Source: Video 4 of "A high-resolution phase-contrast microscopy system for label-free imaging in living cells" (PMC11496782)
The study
The authors adjust a commercial apodized phase-contrast (APC) microscope, a phase-contrast system designed to reduce halos, and compare its images with fluorescent organelle markers in living cultured cells.

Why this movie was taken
It is one of a set pairing APC with one organelle marker at a time. The cells are Vero (African green monkey kidney) cells stably expressing AcGFP1-RhoB, an endosome marker (green), with no virus infection. Three panels show the same area: APC in grey (left), AcGFP1-RhoB fluorescence (middle), merge (right). APC uses 546 nm transmitted light, and APC images are background-subtracted; fluorescence images are deconvolved. The two channels are taken 400-500 ms apart, so moving objects may be slightly offset. 100x oil objective, 37°C, 5% CO2. One frame every 3 s for 2 min 18 s; the clock at upper left is minutes:seconds. Scale bar 20 µm.

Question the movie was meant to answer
What, if anything, in the APC image corresponds to the RhoB-labelled structures, what does it look like there, and how do these structures behave over time?

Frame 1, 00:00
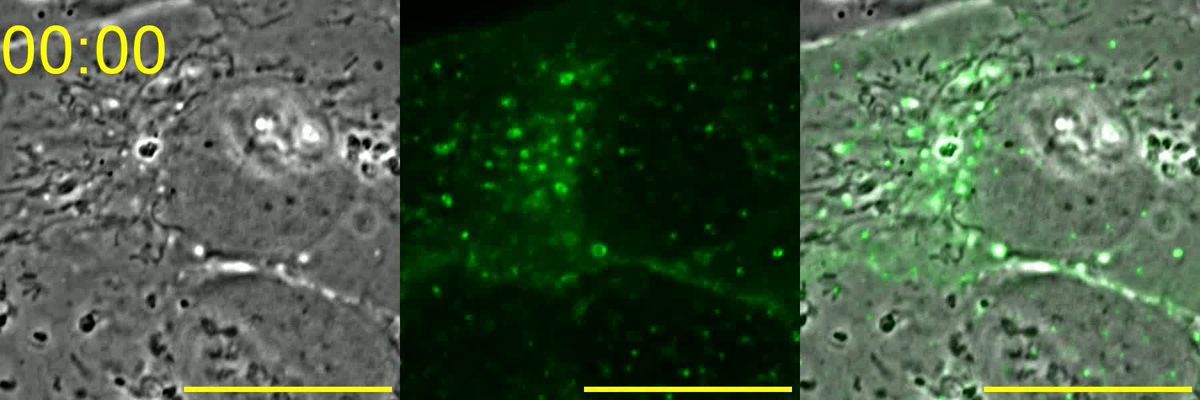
These Vero cells carry AcGFP1-RhoB, a lipid-anchored small GTPase that sits on endosomal membranes and the plasma membrane, and is known from other work to help steer endocytosed receptors toward recycling or degradation. Endosomes normally mature by fusion and fission, and motors carry them along microtubules, so a 3 s interval should separate directed runs from local jiggling. The movie asks whether their optical density alone makes them visible without a label.

At the start, RhoB endosomes crowd beside the large, organelle-poor nucleus, probably around the microtubule-organizing centre, among dark, thread-like mitochondria; smaller puncta are scattered peripherally and over or under the nucleus. Several larger endosomes appear as RhoB rings, as expected for a protein on the limiting membrane. One, near the cell-cell border, coincides with a bright, round APC body, and other bright bodies there also carry RhoB. Brightness opposite to that of mitochondria suggests a watery lumen of lower refractive index than cytoplasm. RhoB also faintly lines the border, consistent with a plasma-membrane pool.

The match is incomplete: many small puncta lack a clear APC counterpart, while the dark granules clustered beside the nucleus, possibly lipid droplets or dense lysosomes, carry little RhoB. One frame cannot yet show movement.

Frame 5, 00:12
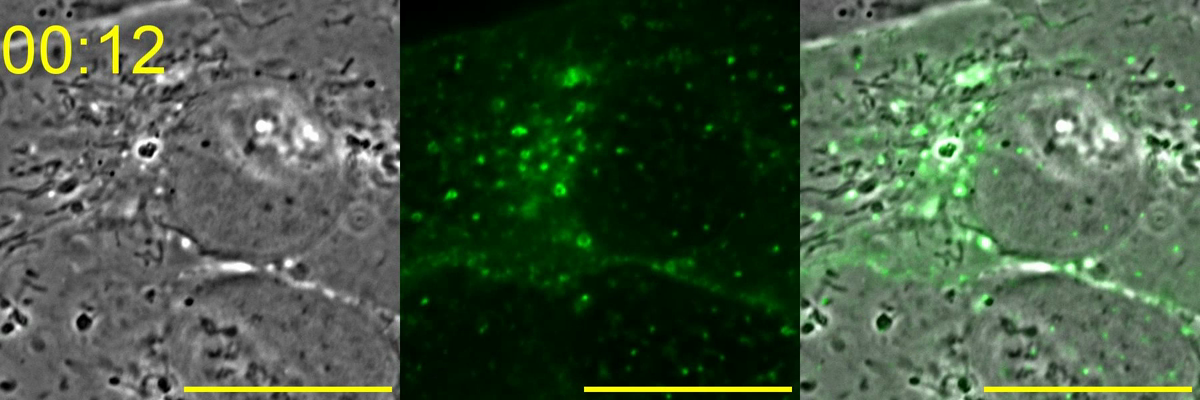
The RhoB endosome at the cell-cell border is now being transported toward the perinuclear cluster. It stays almost still for the first 3 s, then moves about 0.4-0.6 µm per frame in a nearly constant direction, roughly 1.5 µm in all. Its RhoB signal and round, bright APC body move together, much stronger evidence than a single overlap that APC is seeing the endosome itself. The steady heading suggests inward pulling along a microtubule, probably by dynein, although about 0.17 µm/s is slow for a motor and could reflect pauses or drag on a large vesicle.

A neighbouring mitochondrion straightens and its tip slides the opposite way, toward the border, so the whole cytoplasm is not simply drifting. Farther along the border, another bright, RhoB-positive body slides about 1.4 µm toward a smaller one. Beyond the nucleus, a small RhoB endosome dims by about a third as its faint bright APC body also fades. It stays in place, so a slight change of depth is likely, and the paired dimming supports the match.

Most perinuclear endosomes only jostle, suggesting crowding or tethering, and the dark granules shift individually while their cluster keeps its place. No fusion or fission is clear.

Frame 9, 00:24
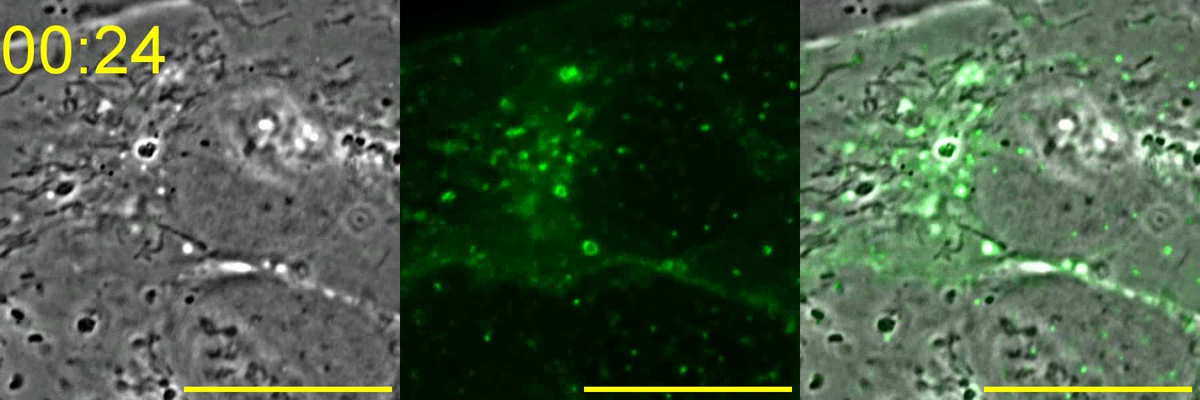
The tracked RhoB endosome reverses direction repeatedly, so the steady inward pull suggested earlier was only one phase of bidirectional transport. It slips about 1 µm back toward the cell border, runs roughly 1.8 µm inward (about 0.6 µm/s, closer to motor speed), returns outward about 1 µm, then nearly stops. It keeps to a path beside the same mitochondrion, consistent with a shared microtubule carrying both dynein and kinesin activity, though the track itself is unlabelled. Its RhoB ring and bright APC body reverse together, strengthening their identity as one organelle.

A second bright APC body, on the perinuclear side, moves inward about 3 µm, brightening by 00:18 and then dimming, probably as it passes through focus. A faint RhoB patch travels with it but shows no clear ring, so it is probably also an endosome, with less RhoB or lying deeper.

In contrast, a RhoB endosome touching a large dark organelle barely moves, suggesting tethering or crowding. On the border, two bright RhoB-positive bodies now sit side by side as separate organelles, and RhoB puncta above the granule cluster gather closer, but fusion is not resolved.

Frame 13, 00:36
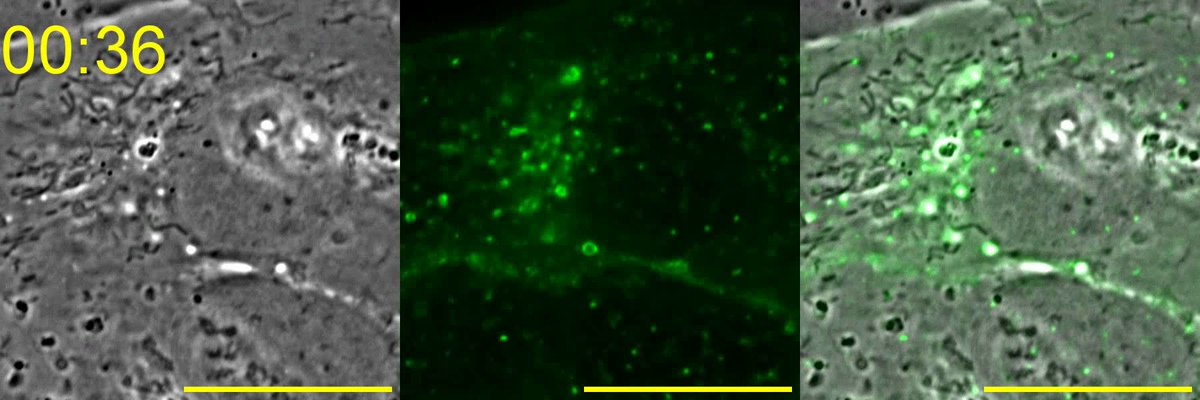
Two RhoB endosomes on the cell border probably fuse. Until 00:30 a small bright body with intense RhoB sits beside a larger one with a fainter rim; at 00:33 only one body remains, and it persists. Its projected area rises from about 0.65 to 0.8 µm², roughly what pooling the two lumens would give, whereas a small body merely hidden behind the larger one would not enlarge it. RhoB first lies as a bright patch on the side where the partner joined, then extends along the rim by 00:36. A change of focus could still enlarge the image, so this is likely rather than proven.

The tracked endosome pauses, shifting a few tenths of a micrometre per frame and about 0.5 µm at the end, while the mitochondrion beside it retracts and buckles by roughly 1-2 µm. The two need not move together, even if they share a track.

The endosome touching the large dark organelle holds for about 9 s, then slides off by 0.6-0.7 µm, so any tether is at most transient. Beyond the nucleus, the small RhoB endosome fades in both channels by 00:36. Near the perinuclear cluster, a bright body and a RhoB punctum reappear together, probably by refocusing.

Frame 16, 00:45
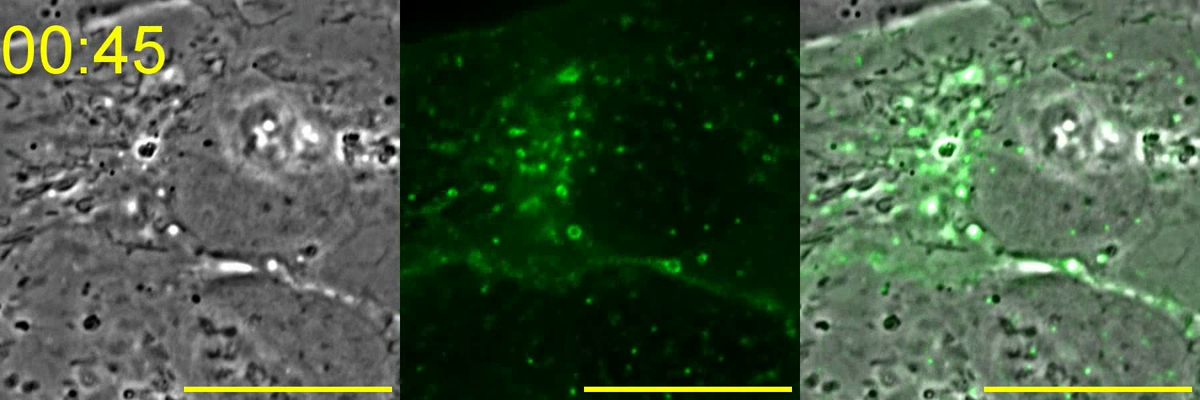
The tracked RhoB endosome ends its pause and makes a sustained run toward the perinuclear cluster, covering about 2.5 µm in steps of roughly 0.6, 1.2 and 0.6 µm without reversing. The fastest step, about 0.4 µm/s, and steady heading fit microtubule transport with dynein probably prevailing for now. Its RhoB ring and bright APC body stay together as it slides past the mitochondrion's tip; the mitochondrion does not follow, so it is not towing the endosome.

On the border, the body from the probable fusion stays single, now with a resolved RhoB ring, and shifts nearly 1 µm. A smaller RhoB-positive, bright body appears beside it at 00:42, on the side opposite to where the earlier partner joined. A dim RhoB blur lay farther out at 00:39, so this endosome probably arrived from there, although budding remains possible.

A dark organelle, out of focus until now, has travelled about 5 µm toward the border since 00:33 (about 0.4 µm/s) and sharpens beside that small endosome at 00:45. It may be a lysosome or lipid droplet; its speed suggests motor transport.

Another bright body near the tracked endosome blurs, probably leaving focus.

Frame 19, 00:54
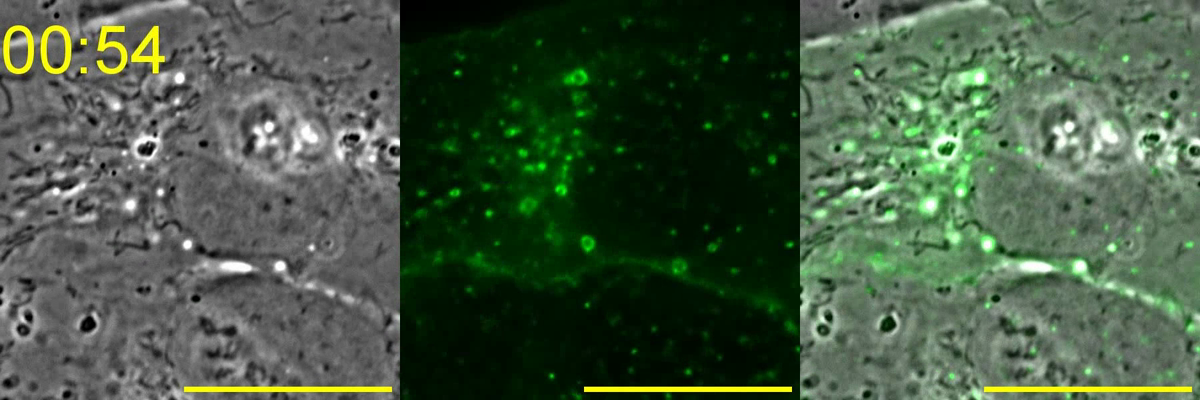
The tracked RhoB endosome gives up its inward run: it stalls for about 3 s, then turns and travels back toward the cell border, covering roughly 2 µm in two steps of about 1 µm (0.3 µm/s). The inward bout at 00:45 was thus not final delivery to the perinuclear cluster. A pause before reversal fits a shift in balance between opposing motors, probably dynein yielding to kinesin, though a track switch is possible. The RhoB ring and bright APC body turn together, again marking one organelle.

On the border, the larger RhoB ring slides back nearly 1 µm, then almost stops. Its smaller RhoB-positive neighbour moves off at an angle by about 1.3 µm, and the newly arrived dark organelle goes with it. The dark organelle defocuses into faint rings by 00:54 while the bright body stays sharp, so these are two organelles at different depths that happen to travel together or are attached.

At the far side of the perinuclear cluster, an elongated RhoB patch resolves toward a clear ring as its APC body sharpens and shifts about 1 µm; it probably came into focus rather than forming anew.

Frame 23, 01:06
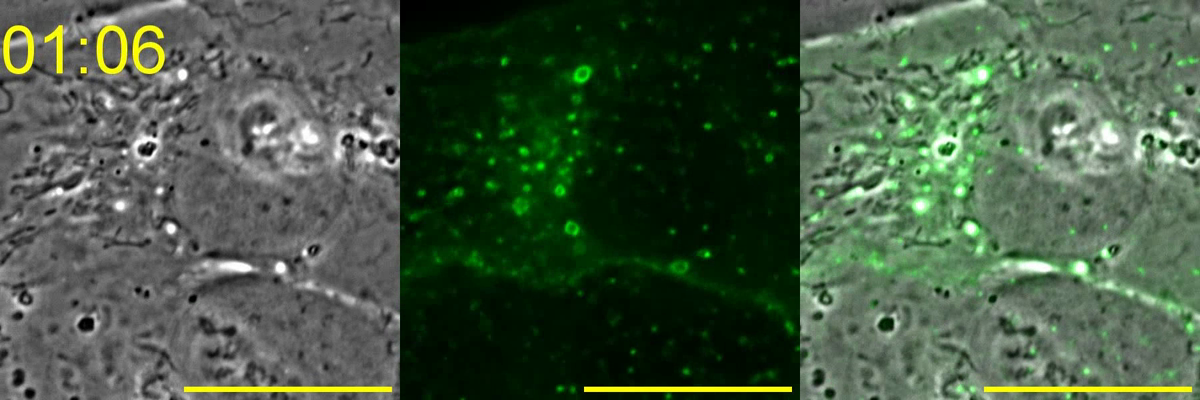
The tracked RhoB endosome switches back to inward transport. It moves about 1.6 µm toward the perinuclear cluster by 00:57 (at least 0.5 µm/s), slips back about 0.9 µm by 01:00, runs inward another 1.2 µm, then almost stops beside the curved mitochondrion. Turning this often within seconds fits opposing motors on one cargo, with dynein probably winning on balance here; the pause could reflect crowding or mitochondrial contact.

A fainter bright APC body, carrying a weak RhoB patch, moves the other way, passing the endosome and shifting about 2.5 µm toward the cell border. Opposite motion of two endosomes this close together rules out simple cytoplasmic flow.

Within the cluster, a diffuse RhoB patch becomes a ring while its bright APC body shifts about 1 µm away from the nucleus, extending the match.

Near the border, the small RhoB punctum lies on its own bright APC spot, with the dark organelle sharp again about 1 µm away. Both drift back toward the border by about 1 µm by 01:06 with their spacing little changed, so an endosome is travelling with a separate dark organelle, perhaps through a membrane contact or on a shared track.

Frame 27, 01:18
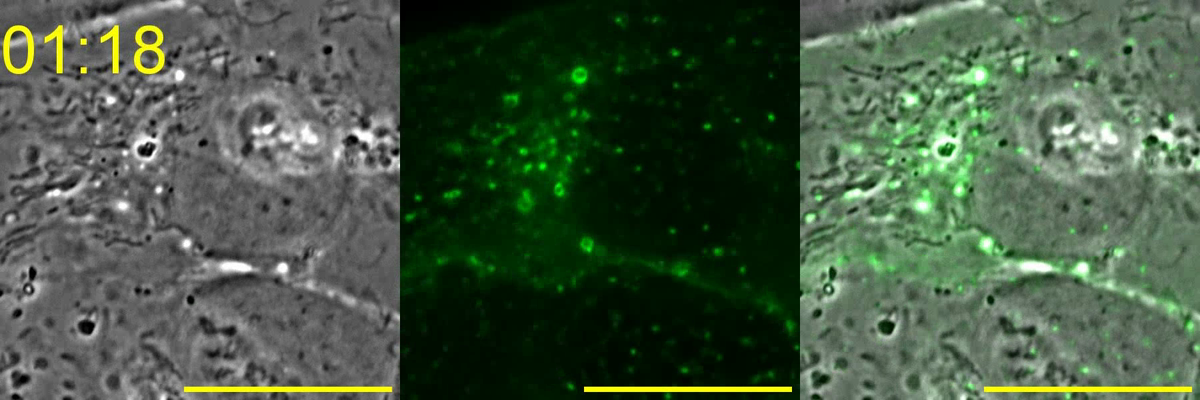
The tracked RhoB endosome leaves its pause beside the curved mitochondrion and swings back toward the cell border. It first slips sideways by about 0.3 µm, then moves about 1.4 µm outward by 01:12 (at least 0.45 µm/s), halts for 3 s, and advances another 1 µm by 01:18. Move-stop-move in one direction suggests kinesin probably prevailing, with brief detachment or obstruction between bouts. The RhoB ring and bright APC body again travel together, while the mitochondrion stays behind, so any contact there did not hold it.

During the halt the endosome meets the fainter, weakly RhoB-positive one, with a sharp RhoB punctum beside the ring at 01:15. By 01:18 the dim endosome lies on its border side, about 2 µm farther out than at 01:06, so the two passed or touched without visibly fusing.

Near the border, the dark organelle and the bright spot beside it lose contrast by 01:18, while the RhoB punctum dims only by about a third and stays discrete; a change of depth is likelier than loss.

Deep in the cluster, another bright body sharpens as its RhoB patch strengthens, probably by refocusing. Other large rings shift by at most about 1 µm, so long-range transport remains selective.

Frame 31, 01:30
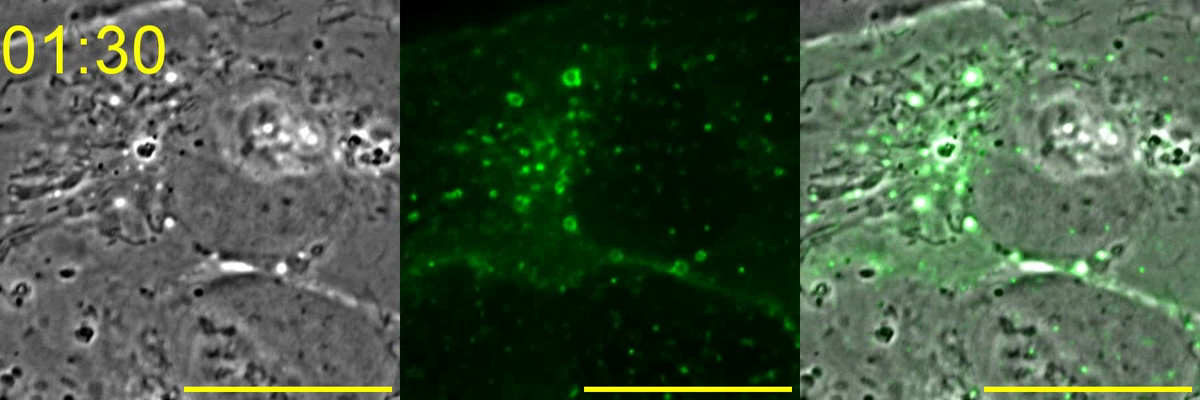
The tracked RhoB endosome reverses again and is carried back toward the perinuclear cluster. It covers about 1.6 µm by 01:21 (at least 0.5 µm/s), nearly stops for 6 s, then advances another 0.7 µm, with ring and bright APC body together. Dynein probably prevails again. Even while nearly still, the endosome trails a thin RhoB tail about 1 µm long toward the border, probably a membrane tubule. Vesicles carrying purified dynein and kinesin-3 elongate during a tug-of-war before reversing (PMC10662051), but here no detachment is seen. The dim RhoB endosome it had met continues about 1.5 µm outward, reaching the border line.

The adjacent mitochondrion's tip meets the endosome during the halt, then folds inward with it into a tight hook. A transient contact or shared microtubule forces could explain this coupling, which earlier bouts lacked; no tether is resolved.

On the far side of the cluster, another bright body moves about 1 µm outward by 01:21 and returns by 01:27 while its RhoB patch sharpens into a ring. The large ring above the nucleus creeps about 0.8 µm.

Near the border, the small RhoB punctum persists throughout; from 01:24 its bright spot and the dark organelle sharpen again side by side.

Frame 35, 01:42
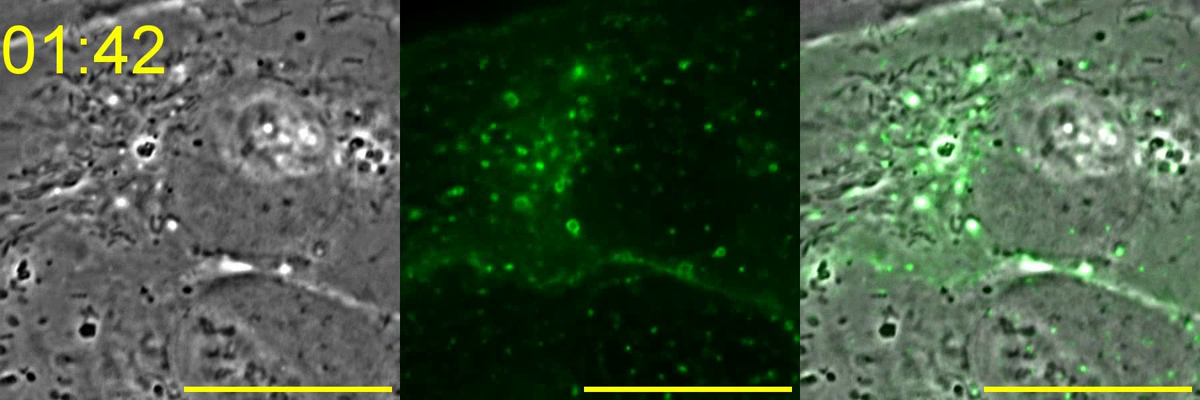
The tracked RhoB endosome has paused beside the hooked mitochondrion, shifting at most about 0.5 µm between frames with little net progress, so the inward bout at 01:30 again stopped short of the cluster. Its ring and bright APC body stay paired. The hook holds its place while the gap beside it varies slightly, so crowding or balanced motors explain the pause as well as a firm tether would.

A nearby mitochondrion withdraws its tip by about 1.2 µm, showing that local remodelling continues around the stalled endosome.

The large endosome above the cluster shifts about 1 µm toward the cell's outer edge, its APC body blurring as its RhoB ring becomes a diffuse spot. Both changes together suggest it is leaving focus rather than losing its lumen. Border rings also weaken while the border line stands out more, probably from a slight focal shift.

Near the border, the small RhoB punctum and its bright APC spot slide about 1.7 µm away from the larger ring, closing the gap to the dark organelle until the bright spot overlaps its blurred outline. Changing its position relative to the dark organelle confirms that these are two organelles in close company.

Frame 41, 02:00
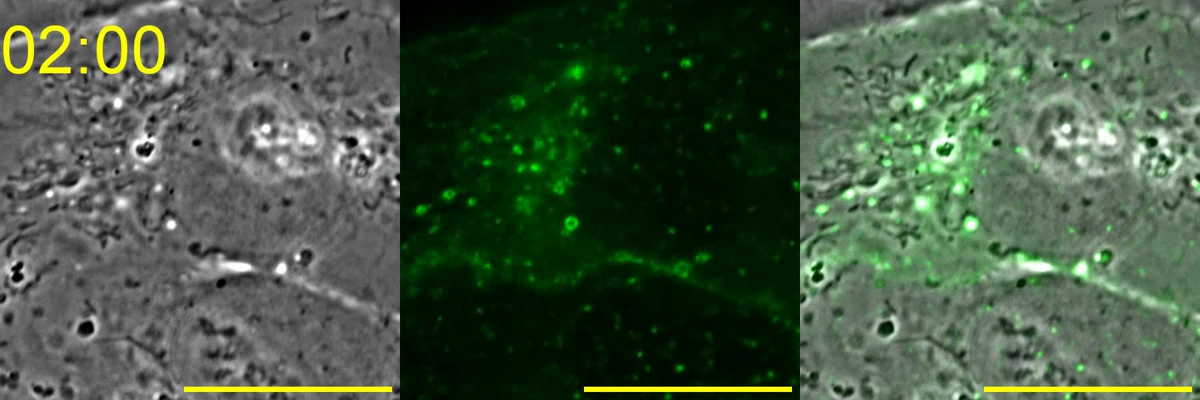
The tracked RhoB endosome remains held beside the mitochondrion. It makes one outward excursion of about 0.8 µm by 01:48, then creeps back almost to its starting point by 02:00, with ring and bright APC body paired. The hooked mitochondrion meanwhile opens into a longer V without carrying the endosome along, which weakens a firm tether and favours balanced motors or crowding.

Near the border, the small RhoB punctum and its bright APC spot stand on the outer flank of the dark organelle at 01:45, then travel more than 2 µm toward the larger ring by 01:51. The dark organelle is sharp beside them again from 01:51, about 1 µm away, and stays with them. Their repeated company suggests a loose attachment or a shared track, and the two remain distinct.

Beside the large dark organelle, a round body slides about 0.8 µm outward with its RhoB signal. The elongated brightness left behind lacks a clear RhoB outline, making halo likelier there. A mid-cluster endosome blurs in both channels while the tracked one stays sharp, so it probably moved in depth. By 02:00 a faint RhoB strand spans the space between two large perinuclear rings, possibly a tubule.

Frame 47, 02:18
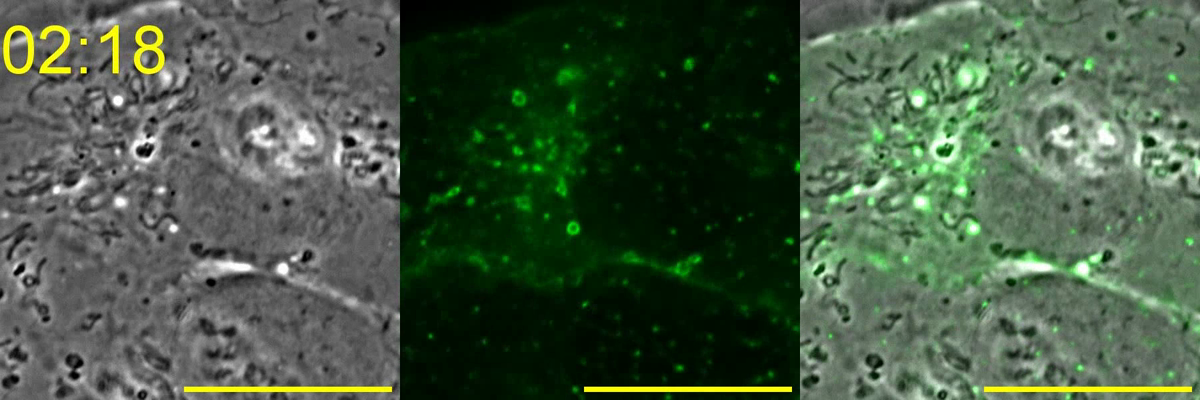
The tracked RhoB endosome ends the movie still shuttling between opposing motors. It moves inward about 0.9 µm by 02:03, pauses, shifts back and forth by about 0.5 µm, then jumps about 1.3 µm toward the border in the last 3 s (at least 0.4 µm/s), probably as kinesin prevails. The mitochondrion curls into a hook by 02:09, then at 02:18 bends out toward the departing endosome, so transient coupling is again plausible, though no tether is resolved.

Beside the large dark organelle, the round body returns about 1.3 µm inward by 02:09, then slips back about half that distance, so its association there is loose. A RhoB punctum above the dark granule cluster dims by 02:09, probably leaving focus. At the border, the small RhoB endosome touches the larger ring from 02:06, still flanked by the dark organelle; fusion is not resolved. A second bright spot on that organelle's other flank at 02:06 lacks RhoB and may be halo.

Overall, larger RhoB endosomes repeatedly match bright, round APC bodies that move with their rings, supporting a low-index lumen. Many small puncta remain unmatched, and APC brightness alone does not establish endosome identity.

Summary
RhoB marks a heterogeneous endosome population in these Vero cells: larger rings and small puncta crowd beside the nucleus, with others scattered peripherally and along the cell border. Most perinuclear endosomes only jostled, whereas a few travelled, so long-range movement was selective. One large endosome began at the border, moved inward by 00:12, reversed repeatedly by 00:24, paused near 00:36 and ran about 2.5 µm inward by 00:45. It turned back by 00:54, then alternated inward and outward through 01:30. It mostly stalled beside a mitochondrion from 01:30 to 02:00 and jumped toward the border at 02:18, ending only about 3 µm inward of its start. A dimmer RhoB endosome passed it and reached the border by 01:30. Speeds of 0.3-0.6 µm/s, sampled every 3 s, fit microtubule transport shared by dynein and kinesin, although neither tracks nor motors were labelled. Two border endosomes probably fused between 00:30 and 00:33. From 00:45 a smaller RhoB endosome there travelled with a dark organelle. Focus changes probably explain several apparent losses and gains.

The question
The movie answers partly. Larger RhoB endosomes clearly correspond to bright, round APC bodies, with RhoB on the surrounding membrane; this polarity suggests a lumen less refractive than cytoplasm, which was not measured. The tracked endosome is the strongest case: ring and body moved together throughout (00:00, 00:36, 01:06, 01:30, 02:18). Others support it above the cluster (01:06, 01:30), deeper inside it (01:30, 02:18) and on the border (01:06), where even a small punctum kept its own bright spot. They jostle, pause or move bidirectionally. In a rough count, about 84% of strong RhoB spots had a bright APC body within 0.5 µm, against 49% at shifted positions; for weak puncta it was 53% against 38%, so many small ones have no clear counterpart. The elongated bright structure on the border lacks a RhoB ring, so brightness alone does not identify an endosome.

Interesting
1. The tracked endosome reverses within seconds (00:24, 00:54-01:30), and after one reversal trails a RhoB tail of about 1 µm (01:24). Dynein and kinesin-3 alone can produce runs, pauses and reversals on purified vesicles, which elongate during tug-of-war (PMC10662051). I am confident of the reversals and tail, not the cause; track switching or sorting tubules could contribute. Label microtubules, image faster and acutely inhibit dynein or kinesin-1.

2. Two border endosomes merge into one larger body as RhoB extends along its rim (00:33-00:36). Confidence in fusion is moderate, because depth overlap and focus can mimic it. Test with a luminal content-mixing dye and fast 3D imaging.

3. A small RhoB endosome with its own bright spot keeps company with a dark organelle about 1 µm away (00:45-02:18), moving with it and around it. I am confident these are two organelles, less so that they are attached. In this study's companion movies, acidic organelles and lipid droplets can both look dark. Test with lipid-droplet and LAMP1 labels plus a contact reporter.

4. A mitochondrion folds inward with the tracked endosome at 01:30 and bends toward it at 02:18, yet does not follow at 00:45 or 01:18. Intermittent contact or shared forces are possible; confidence is low to moderate. Test with a split-fluorescent contact reporter and correlative electron microscopy.

